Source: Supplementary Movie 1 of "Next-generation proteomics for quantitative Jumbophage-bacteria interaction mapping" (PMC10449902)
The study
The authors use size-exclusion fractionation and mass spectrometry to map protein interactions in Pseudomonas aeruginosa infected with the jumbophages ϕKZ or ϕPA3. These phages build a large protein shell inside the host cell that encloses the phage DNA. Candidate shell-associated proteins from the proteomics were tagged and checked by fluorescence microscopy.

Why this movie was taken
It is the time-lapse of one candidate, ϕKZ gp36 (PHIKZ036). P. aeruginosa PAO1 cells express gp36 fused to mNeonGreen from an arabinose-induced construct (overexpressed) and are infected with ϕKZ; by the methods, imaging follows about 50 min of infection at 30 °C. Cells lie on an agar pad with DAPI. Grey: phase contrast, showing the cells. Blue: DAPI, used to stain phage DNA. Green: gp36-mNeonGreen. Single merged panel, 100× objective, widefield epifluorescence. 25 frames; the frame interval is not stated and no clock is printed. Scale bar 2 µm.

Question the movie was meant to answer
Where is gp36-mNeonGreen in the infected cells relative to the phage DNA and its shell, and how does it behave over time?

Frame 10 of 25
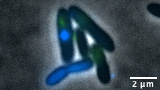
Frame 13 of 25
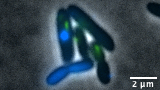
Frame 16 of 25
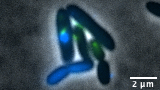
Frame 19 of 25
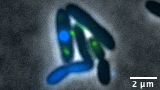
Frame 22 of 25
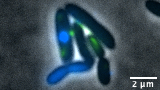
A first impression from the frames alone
Only the infected cell's gp36 body stays highly mobile; the others slow or stop from about frame 13. Seen: before frame 13, gp36 signals shift in several cells. From frames 13-14, the long cell's streak stays put, the spot at the thin cell's flank makes only small moves, and the dividing cell's body stays in one half. The infected cell's body keeps jumping around the DNA focus and crosses it between frames 16 and 17. Known: in uninfected bacteria, the nucleoid and crowding confine large particles, and ϕKZ reorganises the host interior. Inference: loss of the host nucleoid, or another change in the infected cytoplasm, may let a body of this size roam. The other bodies may instead stop because they grow or touch the envelope. The near-synchrony could also come from a focus change around frame 13, but that would not explain the continuing contrast with the infected cell. There is only one infected cell, and the frame interval is unknown.

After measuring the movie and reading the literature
One infected cell's protein clump keeps moving
In the one phage-infected bacterium that could be tracked, a bright clump of a viral protein keeps hopping beside the phage's DNA compartment while the clumps in three neighbours without a visible compartment settle about midway, but with a single infected cell the movie cannot show that infection is the cause.

The tests that would decide this could not be run: there is one infected cell, no nucleoid or envelope label, no known interval and no depth information. The cause is therefore untested.

What is seen is a contrast between one body in the infected cell and one in each of three neighbours that show no phage DNA focus. After separating gp36 from DAPI and phase, steps over 200 nm make up 7 of 10 in the infected cell in frames 13-23, against 1 of 12, 1 of 12 and 0 of 12 in the dividing, thin and long cells in frames 13-25; earlier they were 9/10, 7/12, 6/9 and 5/12. Median late steps are 348 nm against 76, 75 and 58 nm, and the contrast survives removal of slow drift. Phase edges and the DNA focus show no refocus at frame 13, although green bodies sharpen then.

Several measurements go against the first wording. The infected body cannot be followed after frame 23 and nearly rests in 18-21. The long and thin cells' bodies rested before frame 13. A second, dim spot in the infected cell never moves. Early movement in the infected and thin cells is alike. So rest and motion occur in both kinds of cell, and motion does not need a visible infection.

The most likely account is ordinary: the neighbours' bodies lodge or are confined for their own reasons. The long cell's becomes a streak at its edge and the dividing cell's is left in one half. Growth is clear only in the thin cell; with local background removed the dividing body rises slightly and the long one not at all, which weakens a general size explanation. At similar brightness the long streak is still and the infected body roams. That leaves room for an infected interior that is more open, as a minority reading, and for chance among four bodies.

The source paper says gp36 and p64 bodies are mobile throughout the cell, and its one picture of gp36 shows a polar body; it does not report the contrast. The nearest work shows that degrading the E. coli nucleoid frees polar protein complexes, and that aggregates diffuse in nucleoid-free space. ϕKZ displaces the nucleoid, though host DNA persisted at 40 min in one study. The p64 movie cannot replicate this, and its infected cell has a long slow phase.

What remains new is a one-cell contrast worth counting in many cells, not an effect of infection.

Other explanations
1. Infection makes the interior more open to large bodies, by nucleoid loss or rearrangement (about 25%; cause untested, no nucleoid label). For: late contrast at similar brightness and with drift removed; nucleoid degradation releases polar complexes in E. coli. Against: 6/9 thin-cell and 7/12 dividing-cell early steps exceed 200 nm without a visible DNA focus; a dim spot in the same infected cell stays put; the infected p64 cell has a slow phase; ϕKZ-infected cultures still hold host DNA at 40 min; n=1.
2. Chance switching between rest and motion (about 20%). For: rests in the infected, long and thin cells outside the claimed pattern; only four bodies. Against: longest late runs of steps under 160 nm are 11, 8 and 6 in neighbours against 3 in the infected cell.
3. Focus change near frame 13 (about 5%). For: green sharpens. Against: phase edges and DNA area do not change, and infected hops continue afterwards.
4. Active transport, for example by the phage spindle: untested, no spindle marker and no frame interval; not given a separate probability.

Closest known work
Nearest: PMC5966378 (opened). E. coli nucleoid confines large DnaK-IpaC complexes to a pole; DNA degradation lets them spread, while true aggregates do not redistribute. Same: host DNA as a barrier to large bodies. Differs: no phage, dissolving complexes, no compact roaming body.
PMC3636022 (opened): E. coli aggregates diffuse passively, size-dependently, within nucleoid-free space. Same physics; no phage.
PMC7589130 (opened): ϕKZ moves the nucleoid to the periphery, host DNA not fully degraded by 40 min, and it cites a contrary result for a related phage. No particle mobility.
PMC12908238 (opened at passages): jumbo phage review; passages returned contain no cytoplasmic mobility data.
PMC9067925 (abstract only): bouquets of phage particles; not mobility of an overexpressed body.
PMC3956598: tried, not available.
Left as new: only a one-cell contrast in body mobility between a ϕKZ-infected cell and its neighbours. Searches gave no direct match, within title-and-abstract search.

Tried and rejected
Drift and duplicate frames, phase-visible refocus at frame 13 and carriage by slow cell movement rejected as explanations. General growth of neighbours' bodies: my first reading, weakened once local background was removed; clear only in the thin cell. Brightness alone: does not explain the long cell. "Motion requires infection": contradicted by early neighbour steps. Following the infected body to frame 25: not possible after 23. Cytoplasmic green as a gain check: unusable, since the sampled box catches the body's glow from frame 17. Movie 2 as a replicate: different protein, no uninfected tracked cell. Tests that could not be run: more infected cells, nucleoid or envelope label, known interval, 3D, inert particle.

